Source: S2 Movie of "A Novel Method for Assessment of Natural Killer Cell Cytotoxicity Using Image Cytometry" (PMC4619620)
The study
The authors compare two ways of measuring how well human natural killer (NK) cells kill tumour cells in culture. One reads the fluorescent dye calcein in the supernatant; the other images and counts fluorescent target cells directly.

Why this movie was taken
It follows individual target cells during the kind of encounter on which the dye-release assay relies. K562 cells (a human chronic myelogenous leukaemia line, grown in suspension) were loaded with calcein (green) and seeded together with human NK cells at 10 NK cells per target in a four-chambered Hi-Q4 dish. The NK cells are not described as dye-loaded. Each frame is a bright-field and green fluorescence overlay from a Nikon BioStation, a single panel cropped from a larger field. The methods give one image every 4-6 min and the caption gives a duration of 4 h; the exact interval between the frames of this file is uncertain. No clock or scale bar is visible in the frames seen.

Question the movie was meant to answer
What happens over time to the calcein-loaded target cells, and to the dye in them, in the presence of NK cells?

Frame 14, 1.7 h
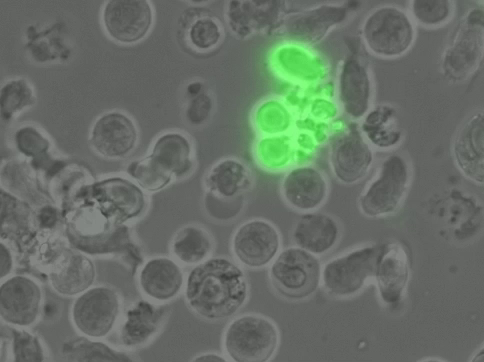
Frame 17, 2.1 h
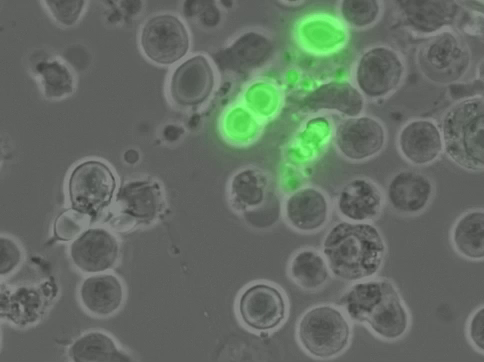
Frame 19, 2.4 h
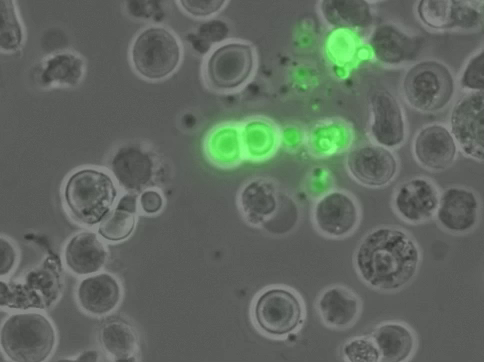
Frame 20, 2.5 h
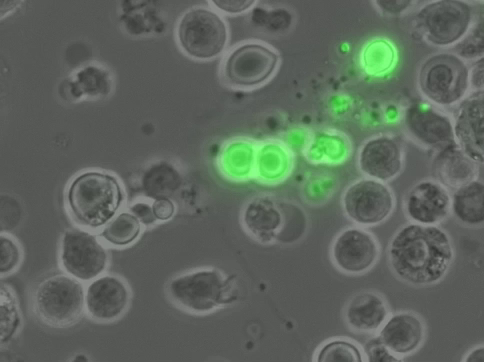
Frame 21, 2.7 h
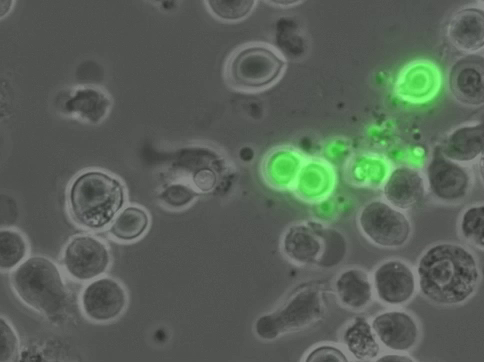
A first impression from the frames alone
Two target lobes persist as a co-rotating doublet with a flat shared face for about 2.5 h. Seen: the pair pivots repeatedly as one unit, travels more than a cell width, joins and leaves a lens-shaped cell, and is contacted by several dark motile cells, yet the flat junction and individual sizes hardly change. Ordinary apoptotic bodies might be expected to scatter like the beads around them. Inference: a remaining cytoplasmic bridge, strong homotypic adhesion, or two equal halves from a failed or aberrant division-like partition. The two lobes together hold only about a fifth of the intact target's volume, against normal daughter cells.

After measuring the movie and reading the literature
Two dead-cell fragments stay paired for two hours
In the one killed leukaemia cell that can be followed, two of its larger round fragments stay pressed together and turn and travel as a pair for about two hours; nothing in the movie tells whether their surfaces simply stick or a thin thread still joins them.

This is one pair of bodies from one killed cell, and its cause is untested: nothing marks membrane, actin or DNA at the junction, there is no z-stack, and the green signal is saturated.

What is seen is solid. A calcein-loaded K562 cell is contacted by unlabelled cells, blebs, and by frame 11 has become several bright bodies. Two of equal size remain side by side in 21 of 21 frames to the end. Their centres stay 34.0 +/- 1.0 px apart in 20 of these, and overlap in projection in one, while the midpoint travels about 416 px and the axis turns roughly 250 degrees. Figure 1d labels panels matching frames 6, 11, 12 and 16 as 90-150 min, giving 6 min per frame and about 2 h, not 2.5 h.

The shared face is partly flattened and variable. Measured 9 px off axis, the gap widens by a median of 1.8 px in 19 readable frames, between a synthetic flat face (-1.0) and synthetic touching circles (5.8). My earlier straight-ridge test could not make this distinction well.

A flattened face does not show a common origin. One lobe makes one with an unlabelled lens-shaped cell in 4 of 4 frames and later comes free, and 5 of 6 unlabelled round-cell contacts also look flattened. Adhesion is therefore the simplest account. One result goes the other way: the pair moved 156-163 px from its sibling fragments at frames 24-26 without splitting, whereas the lens contact broke within about 30 min. The one unlabelled pair that stayed adjacent for 11 of 11 frames hardly moved, so no control shows simple adhesion surviving such movement. A tether remains possible at about 25%.

A division-like origin is poorly supported. The target passes through an irregular blebbing mass and yields at least four bodies, of which the pair holds only about 14-28% by volume; blurred frames 9-10 prevent tracing each lobe.

The source paper shows this cell in Figure 1d for dye retention, and the passages read do not discuss the pair; Figures 2-6 do not show it. The nearest opened paper, PMC4490561, describes blebs of T cells joined by strings before a last separation step. What is left as new is one example lasting about two hours. S1 shows mainly necrosis-like death and cannot test repetition.

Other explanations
1. Leftover membrane or cytoplasmic tether, about 25%. For: the pair outlasts movements that separated it from siblings and from the lens cell. Against: no neck seen; untested.
2. Division-like or failed cytokinesis partition, about 8%. For: equal sizes. Against: an eccentric round body rather than a furrow before death, unequal lobes and blebs at frames 7-8, a blebbing mass at 9-10, at least four bodies at 11; the pair holds only 14-28% of the volume. No DNA or tubulin stain, so not excluded.
3. Two small labelled cells, or a released internalised cell, about 7%. For: ring-like inner outlines at frames 1-7. Against: no second labelled cell is seen arriving before frame 11; the ring may be the nucleus.
4. Projection overlap or identity change (chiefly frames 23-24), about 5% together. Against: constant spacing through turns and moves; only one such pair is ever in the crop.

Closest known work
Nearest opened: PMC4490561 (passages). In T cells, large blebs are joined by string-like apoptopodia, and a separate last step frees bodies of about 5 um. Same: large bodies can stay joined before release. Differs: Jurkat and monocytes, no NK killing, no two-hour pair. 
PMC12401683 (passages): apoptotic bodies last about 3-6 h in culture. Same: intact for hours. Differs: nothing on pairing in the passages read.
PMC4619620 (source, passages): same movie; reports dye retention.
PMC6288192, PMC10563152: openings only, not opened.
Left as new: only that one equal pair stayed together for about 2 h while moving. None of the 9 searches surfaced a report of this, which is a limited search of titles and abstracts.

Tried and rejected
- Dye continuity across the junction: green saturated.
- Ridge straightness as proof of a flat face: withdrawn as decisive, since a synthetic touching pair gives 0.9 px; replaced by gap widening, which separates synthetic touching from flat.
- Ridge values for the granular/lens pair: withdrawn, because the peak search hit its window edge in 6 of 6 frames; only adjacency by eye is kept.
- My earlier claim that the other fragments stay mostly within 60-150 px: corrected; their median distance reaches 163 px.
- Automatic circle fits in 8 frames: replaced by centres set by eye.
- Flat face as evidence of shared origin: rejected, the lens cell makes one too.

